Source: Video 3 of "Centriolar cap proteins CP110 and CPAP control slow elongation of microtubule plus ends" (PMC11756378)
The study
The authors purify human proteins found at the distal ends of centrioles (CP110, CEP97 and CPAP) and test in vitro, without cells, what they do to dynamic microtubules, alone and in combination.

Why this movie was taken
It belongs to the experiments combining two proteins. Microtubules grow from GMPCPP-stabilised seeds attached to a coverslip, in 15 µM porcine brain tubulin, 20 nM CEP97^CP110-GFP (CEP97 residues 1–650 fused to CP110 residues 581–991) and 50 nM CPAP-N WT-mCherry (CPAP residues 1–607 with a dimerising leucine zipper). TIRF microscopy at 30°C. Magenta: the stable seed and also CPAP-N WT-mCherry, which share a channel, so CPAP may be hidden by the bright seed. Gray: tubulin. Green: CEP97^CP110-GFP. Single panel with one microtubule; the plus end is on the right. The three colours were taken one after another, every 3 s for about 10 min; the printed clock runs from 00:00 to 09:57 (min:s). Scale bar 2 µm.

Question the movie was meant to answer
How does the microtubule plus end behave over time when both proteins are present, and where is the GFP-tagged protein?

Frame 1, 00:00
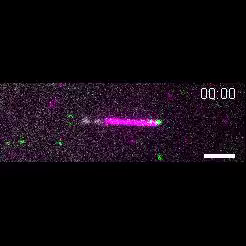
A centriole keeps its microtubules at a set length and extends them very slowly, and this assay rebuilds part of that control from purified parts. Tubulin adds to both ends of a GMPCPP seed, which itself does not depolymerise. Ordinarily the plus end grows faster, its GTP cap is lost at catastrophe, and the lattice shrinks back to the seed. From other work, CP110 and CEP97 cap the distal centriole end and restrain elongation, while CPAP binds tubulin and microtubule tips (PMC4912634) and favours slow, processive growth. The movie asks which activity prevails when both share a plus end, or whether they combine.

At the start, CEP97^CP110-GFP already sits as a compact spot on the plus end of a seed roughly 3.5 µm long, with little or no tubulin lattice resolved beyond the seed. The opposite, minus end carries a faint tubulin extension of about 1.5 µm, so the tubulin is competent to polymerise. That asymmetry reverses the usual one and suggests the plus end is being held back, although one frame cannot separate a block from a recent catastrophe or slow growth. CPAP cannot be judged at this tip, because the seed shares its channel. Scattered GFP spots off the microtubule are probably protein stuck to the glass.

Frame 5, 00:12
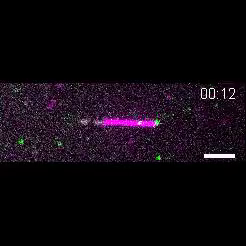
CEP97^CP110-GFP stays on the plus end throughout these 12 s, and that end does not measurably lengthen or shorten. At this tubulin concentration, a free plus end would typically add roughly 0.3 µm in this time, enough to begin to show. The result therefore favours a tip held in check over uninterrupted normal growth, but the interval is too short to exclude a pause or very slow elongation. The faint minus-end extension also keeps its length, so neither end reveals net tubulin addition yet.

Pale spots flicker along the seed, near the plus end at first, briefly near the minus end, then about 1 µm behind the tip. These may be CEP97^CP110-GFP molecules landing on the lattice and leaving within a frame or two, although tubulin signal over the seed could look similar. If they are GFP, the contrast with the persistent tip spot would indicate preferential retention at the plus end. A GFP spot just beyond the minus-end extension fades within seconds, either a brief encounter with the glass or a stuck molecule that blinks.

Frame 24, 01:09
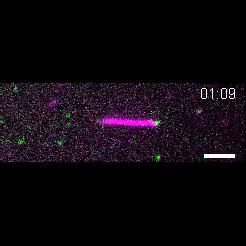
The minus end undergoes catastrophe while the plus end stays blocked. The minus-end tubulin extension holds its length of about 1.5 µm until 00:48, and at 00:51 it is gone and only the stable seed remains. Losing that much within one 3 s interval means at least about 30 µm/min, fast but plausible for a GDP lattice that has lost its GTP cap; an extension breaking off or swinging away from the glass would look similar. At most a faint stub is present there at 01:09, too weak to call regrowth.

CEP97^CP110-GFP is briefly seen at the minus-end seed boundary at 00:51 and is gone by 01:00. It may have bound the newly exposed end or landed by chance; nothing shows that it triggered the catastrophe.

At the plus end, CEP97^CP110-GFP persists and no extension emerges over 57 s, when a free end would probably have added over 1 µm. This makes a brief pause less likely and sustained blocking more so, though very slow growth below resolution remains possible.

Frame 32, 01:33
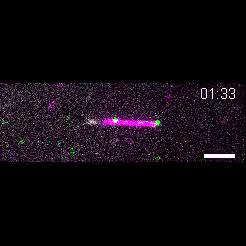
The minus end is growing again while the plus end remains blocked. The faint stub seen at 01:09 lengthens to about 1 µm by 01:33, so it now looks like the start of regrowth. The stable seed can evidently restart polymerisation soon after catastrophe, and the dim, noisy tip makes any growth rate only approximate.

This regrowth is a useful internal control. Free tubulin is sufficient for elongation at one end of this microtubule, so general tubulin depletion cannot explain the still plus end. CEP97^CP110-GFP remains there throughout and no tubulin emerges over 93 s, when a free plus end would probably have added about 2 µm. This strengthens the case for local capping, although CPAP remains hidden by the seed and could contribute.

A GFP spot lands on the seed about 0.8 µm from the minus end at 01:33, supporting occasional lattice binding. Pale spots also recur about 1 µm behind the plus end, perhaps at a lattice defect.

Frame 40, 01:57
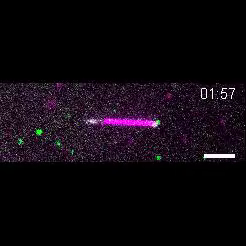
The plus end remains blocked through 117 s, long enough for a free end to have added roughly 2.5 µm. CEP97^CP110-GFP stays at the seed tip, although its signal looks weaker from about 01:36 to 01:48 and is clearer again by 01:54. That could reflect partial exchange of molecules at the tip or simply noise, but no growth escapes during the dimmer spell. By 01:54–01:57 a pale patch sits just inside the GFP. It may be a little tubulin at the tip, or overlap of GFP with the bright seed; the end has not measurably advanced.

The minus-end extension stays near 1 µm, so its regrowth has slowed or paused. Slow minus-end growth could also be lost in the noise over 24 s.

The GFP spot on the seed is gone by 01:36, and another touches the minus-end seed boundary only briefly at 01:42 without visible shrinkage. Such short visits contrast with lasting plus-end retention. The recurrent pale signal behind the tip is gone by 01:54, so a stable defect there remains unproven.

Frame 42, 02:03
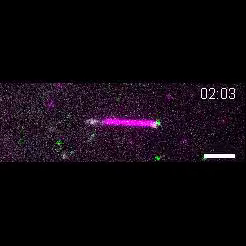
The plus end stays blocked, and the pale patch just behind CEP97^CP110-GFP has now lasted from 01:54 to 02:03. That persistence makes flicker less likely and a short stretch of tubulin, at most a few tenths of a micrometre, more plausible. CEP97^CP110-GFP remains on the outer side of the patch without measurable advance. If tubulin is being added there, the cap may be letting through a very slow trickle, perhaps with CPAP's help, but overlap of the seed and GFP signals still cannot be excluded. Six seconds is too short to detect such slow growth.

The minus-end extension keeps its length near 1 µm, so it shows neither clear growth nor a new catastrophe.

Away from the microtubule, a bright GFP spot disappears between 01:57 and 02:00 and others dim. Not all the background spots are therefore permanently stuck to the glass, as first suggested; some are brief visits, unlike the lasting plus-end signal.

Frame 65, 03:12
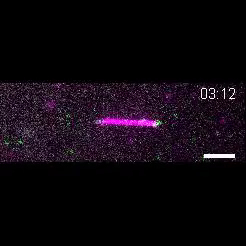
The minus end completes a second cycle of growth and catastrophe while the plus end remains restrained. The minus-end extension lengthens from about 1.1 µm to 1.6 µm by about 02:09, so its apparent stall was only a pause or slow growth lost in noise. It holds that length until 02:33 and at 02:36 has vanished back to the seed, a loss of about 30 µm/min or more in one 3 s interval, which would suit an uncapped GDP lattice. The bare seed shows no clear regrowth until a stub of roughly 0.3–0.5 µm appears by 03:12, probably reflecting slow renucleation.

CEP97^CP110-GFP almost disappears from the plus end around 02:21–02:33 and is weak again at 03:12, yet the tip neither escapes nor collapses over 69 s, when a free end would probably have added about 1.5 µm. The pale patch behind it has now lasted over 75 s, favouring a tiny tubulin stretch over flicker. Its outer edge has crept outward by slightly under 0.1 µm since it appeared, close to the limit of resolution. If that is polymer, the tip is protected as well as restrained, and growth is extremely slow. CPAP's contribution there is still hidden.

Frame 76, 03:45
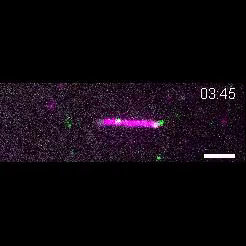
The plus end takes its first clear step outward while staying restrained. CEP97^CP110-GFP, faint at 03:12, returns about fourfold brighter at 03:15 and sits 0.15–0.2 µm farther out than before, and it stays there through 03:45. Faint signal lies between it and the pale patch. A newly bound cluster could exaggerate an apparent advance, but the shift persists for 30 s and exceeds the earlier scatter in tip position, so a short stretch of tubulin has probably been added beneath the cap. A free end would probably have added about 0.7 µm in this time; CPAP's help is only a guess. The return in brightness fits molecular turnover at the tip.

The minus end shows only a short tubulin stub, perhaps reaching 0.6–0.8 µm around 03:30 and near 0.4 µm by 03:45, too faint to call a growth-and-shrinkage cycle.

A pale spot appears on the seed about 1 µm from the minus end at 03:15, again at 03:36 and at 03:45, close to where GFP landed at 01:33. Repeated landings there hint at a preferred lattice site, though chance remains possible.

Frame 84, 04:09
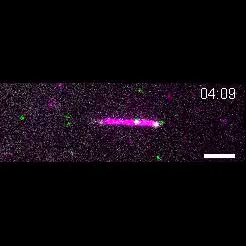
The plus end remains restrained, and its outward step does not continue. CEP97^CP110-GFP dims at 03:48–03:54, is clear again at 03:57–04:00 and fades somewhat by 04:09, but the tip keeps the 0.15–0.2 µm it gained even when the GFP is dim, so that step was not just a brighter spot. A free end would probably have added about 0.5 µm. The fluctuation fits molecules exchanging at an occupied tip, though focus or noise could add to it. The pale patch behind it has now lasted over two minutes, so a small protected stretch of tubulin remains plausible, with CPAP possibly present.

The minus end carries CEP97^CP110-GFP briefly, at the base of the extension at 03:51 and toward its outer end at 03:54, and the signal is gone by 04:00. The faint tubulin extension survives the visit and is perhaps 0.7 µm long afterwards, so brief binding there neither triggers catastrophe nor visibly stops growth for long.

Pale spots sit on the seed near the minus end at 04:00, then past mid-seed at 04:06–04:09. A molecule diffusing along the lattice or separate landings would both fit; the changing positions weaken the idea of one preferred site.

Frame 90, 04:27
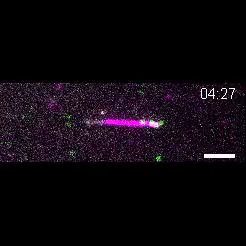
The plus end stays capped while the minus end adds tubulin again. The minus-end extension lengthens from roughly 0.7 µm to a little over 1 µm by about 04:15 and then roughly holds, so tubulin remains available. CEP97^CP110-GFP brightens around 04:21–04:24 and dims by 04:27 without moving, whereas a free plus end would probably have added about 0.4 µm. Changing occupancy with no escape of growth fits a cap made of several exchanging molecules, although noise could contribute.

The pale spot past mid-seed settles about 1.1 µm behind the plus end by 04:12 and remains there through 04:27, close to where earlier signals recurred. That revives the idea of a preferred lattice site, perhaps a defect holding CEP97^CP110-GFP or incorporating tubulin; the signals overlap too much to tell. At 04:27 another pale patch appears between it and the tip, which may be a fresh landing. It lies on the seed, so it does not represent plus-end growth.

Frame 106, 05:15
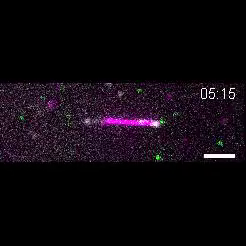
The plus end stays restrained for another 48 s, in which a free end would probably have added about 1 µm. CEP97^CP110-GFP is clear from 04:36 to 04:42, nearly disappears at 05:06 and is back at the same place by 05:15, with at most about 0.05 µm of outgrowth and no loss. A few molecules, too dim to detect here, may be enough to hold the end while others exchange. The tip now lies about 0.25 µm beyond where CEP97^CP110-GFP sat at the start, so growth is very slow and uneven rather than absent, if polymer lies beneath it. The pale patch behind the GFP, now over three minutes old, does not collapse, as expected of protected tubulin.

The minus-end extension lengthens slowly, from a little over 1 µm to about 1.2–1.3 µm, and its tubulin signal strengthens, so tubulin is still being added at that end without catastrophe.

On the seed, the patch that appeared near the tip at 04:27 is gone by 04:30, consistent with a brief landing. The signal about 1 µm behind the plus end fluctuates but keeps returning, strengthening the case for a preferred site there.

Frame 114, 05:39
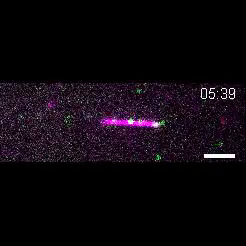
The minus end undergoes its third catastrophe while the plus end stays capped. The minus-end extension is still a little over 1 µm long at 05:36 and is essentially gone at 05:39. If it all depolymerised, it shrank at 20 µm/min or more, fast but plausible for an uncapped GDP lattice; in a single frame, polymer swinging away from the glass would look similar. No CEP97^CP110-GFP is evident at that end beforehand, so chance loss of the GTP cap is a sufficient explanation.

At the plus end, CEP97^CP110-GFP and the pale patch behind it hold their places, whereas a free end would probably have added about 0.5 µm. This end is again spared both growth and collapse.

CEP97^CP110-GFP also appears on the seed about 1.8 µm behind the plus end from 05:30 and is bright by 05:39. Another spot appears nearer the minus end at 05:36. The preferred site at 1 µm is therefore not the only place the protein can dwell, even though only the tip retains it for minutes.

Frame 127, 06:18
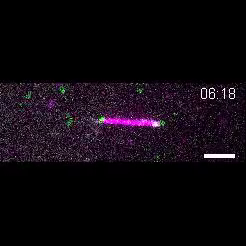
The minus end starts again slowly after its catastrophe while the plus end stays capped. The minus-end tubulin does not reappear at its former length; only a faint stub of about 0.3 µm is visible from 05:51 to 06:06. This favours real depolymerisation at 05:39 over polymer swinging out of view.

CEP97^CP110-GFP then visits that end, about 0.5 µm beyond the seed at 06:12 and brightly at the seed boundary by 06:18. The stub may have shrunk beneath it, or a molecule may have diffused or landed separately; haze beyond the seed is too diffuse to count as polymer. Whether this visit blocks regrowth depends on how long it lasts.

At the plus end, CEP97^CP110-GFP and the patch behind it keep their places for 39 s, when a free end would probably have added about 0.8 µm. On the seed, the bright spot lies about 0.4 µm nearer the plus end at 05:45 and is lost by 06:00, suggesting diffusion or a new landing, and weaker retention than at the tip.

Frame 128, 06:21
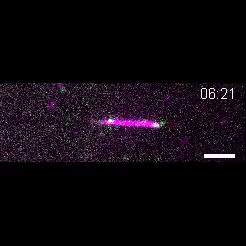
CEP97^CP110-GFP does not stay on the minus end. The bright signal at the seed boundary at 06:18 is gone by 06:21, and a comparably bright pale spot now sits on the seed about 0.6 µm closer to the plus end. One molecule or small cluster may have diffused that far along the lattice in 3 s, but unbinding and a separate landing would look the same. Either way, the minus end held it only briefly, so this visit cannot provide the lasting block seen at the plus end. With the GFP gone, a faint tubulin extension of perhaps 0.5–0.7 µm can be made out beyond the seed, so the stub probably survived the visit or is regrowing; it is too dim to measure a rate.

At the plus end, CEP97^CP110-GFP is slightly dimmer but holds its place with the patch behind it. Three seconds is too short to test for slow growth there.

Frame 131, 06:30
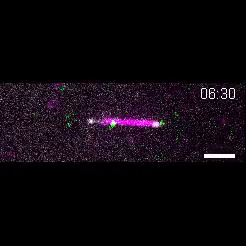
The minus end now carries a tubulin extension that reaches about 0.8 µm beyond the seed, so it is probably still recovering from its third catastrophe. Its outer end is the clearest part: a compact pale spot appears there by 06:24 and holds its place through 06:30, joined to the seed by a dimmer signal. The spot is probably tubulin at the tip, but a small tubulin cluster, or protein overlapping with tubulin, would look much the same. No distinct CEP97^CP110-GFP is seen there, and 9 s is too short to measure a growth rate at this end.

On the seed, CEP97^CP110-GFP near the minus end is lost by 06:24, then reappears by 06:27 about 0.2 µm farther in and stays through 06:30. That gap favours unbinding followed by a new landing, although diffusion with a dim frame is possible.

At the plus end, CEP97^CP110-GFP and the patch behind it keep their places, so the cap persists without measurable growth or loss.

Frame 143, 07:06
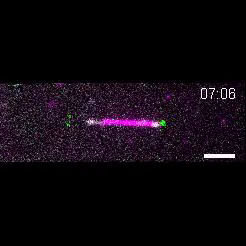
The plus end stays restrained for another 36 s, in which a free end would probably have added about 0.8 µm, but it is not fully blocked. CEP97^CP110-GFP is faint at 06:48, clear by 06:54 and bright at 07:06. It moves outward by no more than about 0.1 µm here, yet it now lies about 0.35 µm beyond its starting place, and the gap between it and the pale patch has widened. Slow growth beneath an exchanging cap fits better than a static block. The patch itself, now over five minutes old, does not collapse, as expected if this end is also protected from catastrophe.

The minus-end extension barely changes. Its compact outer spot holds its place, broadening outward by 0.1–0.2 µm at most, so the regrowth suggested at 06:30 has paused or become very slow. A tubulin cluster held on the glass would be equally still; CPAP could contribute to the spot, but the overlapping signals do not settle it.

CEP97^CP110-GFP visits the extension's base at 06:48 and is gone by 06:54 without shrinkage. On the seed, the 06:30 spot is lost by 06:36, and another, about 1.2 µm from the minus end at 07:00, is gone by 07:06. Lattice and minus-end visits remain brief.

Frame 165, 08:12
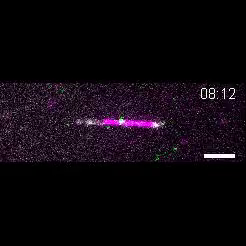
The minus end resumes growth while the plus end stays restrained even as its cap signal comes and goes. Faint tubulin appears beyond the compact minus-end spot from about 07:51, and by 08:12 the extension reaches roughly 1.7 µm from the seed, compared with about 1.1 µm before. The spot itself stays put, so it did not mark a moving tip as suggested at 06:30; it is probably tubulin or protein fixed on the lattice or glass.

At the plus end, CEP97^CP110-GFP is bright at 07:18, weaker by 07:27 and undetectable in many frames from 07:48 to 08:12, but visible again at 08:03 and faintly at 08:09. Molecules are probably leaving and rebinding, on top of a general fading of GFP across the field that suggests bleaching. No polymer clearly passes their former position, although a free end would probably have added about 1.4 µm over 66 s. A few remaining molecules may suffice, perhaps with hidden CPAP. Pale signal now reaches out to the GFP position, as expected if tubulin lies beneath the cap.

CEP97^CP110-GFP appears at the minus-end seed boundary at 08:06, about 0.5 µm along the seed at 08:09 and 1.2 µm along at 08:12. That inward progression suggests diffusion along the lattice, though separate landings would look similar.

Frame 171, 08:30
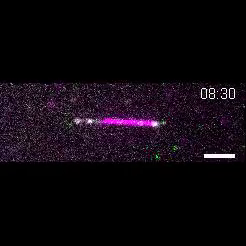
The plus end stays restrained with only weak CEP97^CP110-GFP on it. The protein is almost undetectable at 08:12, weakly visible at 08:21–08:24 and fainter at 08:30. Bleaching alone cannot explain a signal that returns, so labelled molecules are probably rebinding a tip that survived the dim spells without visible outgrowth or collapse. Over these 18 s CEP97^CP110-GFP does not measurably advance, whereas a free end would probably have added about 0.4 µm. It sits about 0.5 µm beyond the centre of the pale patch, and tubulin signal fills much of that gap, so the capped end has probably crept outward over minutes, possibly with hidden CPAP's help.

The minus-end extension lengthens a little, from about 1.7 to 1.9 µm, and its outer end brightens into a compact spot.

On the seed, CEP97^CP110-GFP is lost after 08:15, and a bright spot visits the minus-end extension at 08:18 only. The 2 µm jump favours a separate landing over diffusion, and no shrinkage follows.

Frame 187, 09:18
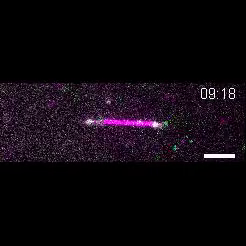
The plus end advances visibly while the minus end loses the outer part of its extension. CEP97^CP110-GFP brightens at 08:45, is nearly undetectable at 09:09 and returns by 09:18, and its outer edge moves about 0.15–0.2 µm outward, roughly 0.2 µm/min. That is faster than earlier at this end, yet a free end would probably have added about 1 µm. Tubulin signal now fills more of the gap between the pale patch and the GFP, so polymer is probably extending beneath the protein rather than the protein drifting off the tip. The gap looks slightly pinkish, but so does the tubulin of the minus-end extension, so this tint is not evidence of CPAP-N. Growth with an intermittently dim cap could mean that lower occupancy loosens the restraint, or that bleached molecules still sit there.

The minus-end extension holds at about 1.9 µm until 09:15. By 09:18 its outer 0.7 µm or so is gone and polymer seems to end at the compact inner spot, with dim signal still joining it to the seed. That is at least about 14 µm/min, fitting catastrophe. The inner spot may mark a site that halts shrinkage, unless 09:18 simply catches it midway.

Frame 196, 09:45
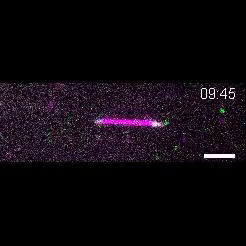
The minus end finishes the shrinkage caught midway at 09:18, while the plus end keeps its recent gain. At 09:21 the compact inner spot has already vanished with the lattice around it, leaving a tubulin stub of about 0.5 µm. Shrinkage therefore ran on at about 13 µm/min or more past the spot, so my suggestion that the spot halts shrinkage was wrong. Its loss also argues against a cluster fixed to the glass and fits tubulin or protein carried on the lattice. A weak CEP97^CP110-GFP signal sits at the seed boundary at 09:21, where shrinkage stops short of the seed; whether it helped to stop it cannot be told. The stub then flickers in length through 09:45 without clear regrowth or loss.

At the plus end, CEP97^CP110-GFP brightens at 09:36 and stays outermost without slipping back; any further advance is below about 0.1 µm, whereas a free end would probably have added about 0.6 µm. The tubulin bridging the pale patch and the GFP varies in brightness but is present in most frames, which supports slow growth beneath the cap. CPAP's role stays unresolved. A pale-to-GFP spot near mid-seed at 09:42 is gone by 09:45, another brief lattice visit.

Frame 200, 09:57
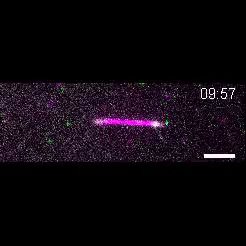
The plus end finishes the movie without an escape or a catastrophe, and its net behaviour is very slow growth rather than a complete block. CEP97^CP110-GFP does not measurably advance in these 12 s. However, the tip now lies about 0.55 µm beyond its position at the start, while the seed has not moved, and CEP97^CP110-GFP sits about 0.7 µm beyond the centre of the pale patch. Tubulin signal about as bright as the minus-end lattice bridges much of that gap, so polymer probably lies beneath it. The tip therefore advanced at about 0.05 µm/min on average, perhaps ten- to twentyfold slower than a free end, mostly in a step at 03:15 and a faster stretch from about 08:40. My early reading of a fully blocked end was too strong. CEP97^CP110-GFP may restrain and protect the tip while CPAP-N helps tubulin add beneath it, but CPAP's role is inferred from other work.

The minus-end tubulin stub stays near 0.5–0.7 µm, within flicker, so it neither clearly regrows nor collapses. Its repeated catastrophes, never seen at the plus end, fit protection that is local.

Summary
Tubulin adds to both ends of a stable seed, and here the two ends behave differently. CEP97^CP110-GFP occupies the plus end at 00:00 and recurs there until 09:57, with dim spells around 02:21–02:33, 05:06, 07:48–08:12 and 09:09. That fits a few exchanging molecules holding the tip, although GFP also fades across the field, probably by bleaching. I first read this end as blocked, but it advances about 0.55 µm in ten minutes relative to a seed that does not move, with CEP97^CP110-GFP outermost and tubulin filling in behind. The average of about 0.05 µm/min is far slower than a free plus end; one assay at 15 µM tubulin gave about 0.6 µm/min (PMC4912634). No catastrophe is seen.

The minus end, where CEP97^CP110-GFP only visits, stays dynamic. Its extension, 1–2 µm long, is lost to the seed at 00:51, 02:36 and 05:39, each time within about 3 s, and to a short stub by 09:21. It regrows after the first three losses. Tubulin was therefore available, and the restraint and protection are local. From other work, CPAP favours slow, processive growth, so it may help tubulin add beneath the cap.

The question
The movie answers most of the question. CEP97^CP110-GFP is at the outermost plus end, recurrently throughout, with only brief visits elsewhere on the microtubule. The plus end neither grows fast nor collapses; it grows very slowly and processively.

The growth is uneven. The tip hardly moves until a step of 0.15–0.2 µm at 03:15, creeps to about 0.35 µm by 07:06, then gains about 0.2 µm after about 08:40. By the end, the tubulin between the seed and the GFP is about as bright as the minus-end lattice, so the advance does not rest on the GFP's displacement alone.

In the paper's movie of CEP97^CP110-GFP added without CPAP-N (but with EB3), a plus end that had been growing and collapsing repeatedly is fixed, and its GFP stays almost in place for the last three minutes. That agrees with CPAP-N turning a block into slow growth, but conditions differ. CPAP's position stays unresolved because of the shared channel, and one microtubule cannot show that both proteins are needed.

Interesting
1. The plus end survives when CEP97^CP110-GFP is undetectable in many frames (07:48–08:12). A few molecules, bleached ones, or hidden CPAP may suffice. I am fairly sure of the dimming, but not of the cause. Single-molecule imaging with photobleaching, then protein washout, would measure exchange and the minimum occupancy.

2. The fastest growth, roughly 0.14 µm/min after about 08:24, comes when CEP97^CP110-GFP is often dim. Fewer cap molecules might leave more protofilaments free to take up tubulin. Confidence is low, because bleaching hides the true occupancy and this is one tip. Varying the ratio of the two proteins, with CPAP in a channel separate from the seed, would test it.

3. CEP97^CP110-GFP or pale signal returns to sites about 1 µm behind the plus end and about 1 µm from the minus end. These could be lattice defects. Confidence is low, since other sites are visited and some spots seem to move inward along the seed from the minus end (04:00–04:12, 08:06–08:15), as diffusing molecules would. Mapping landings on seeds with induced defects would show whether they cluster there.

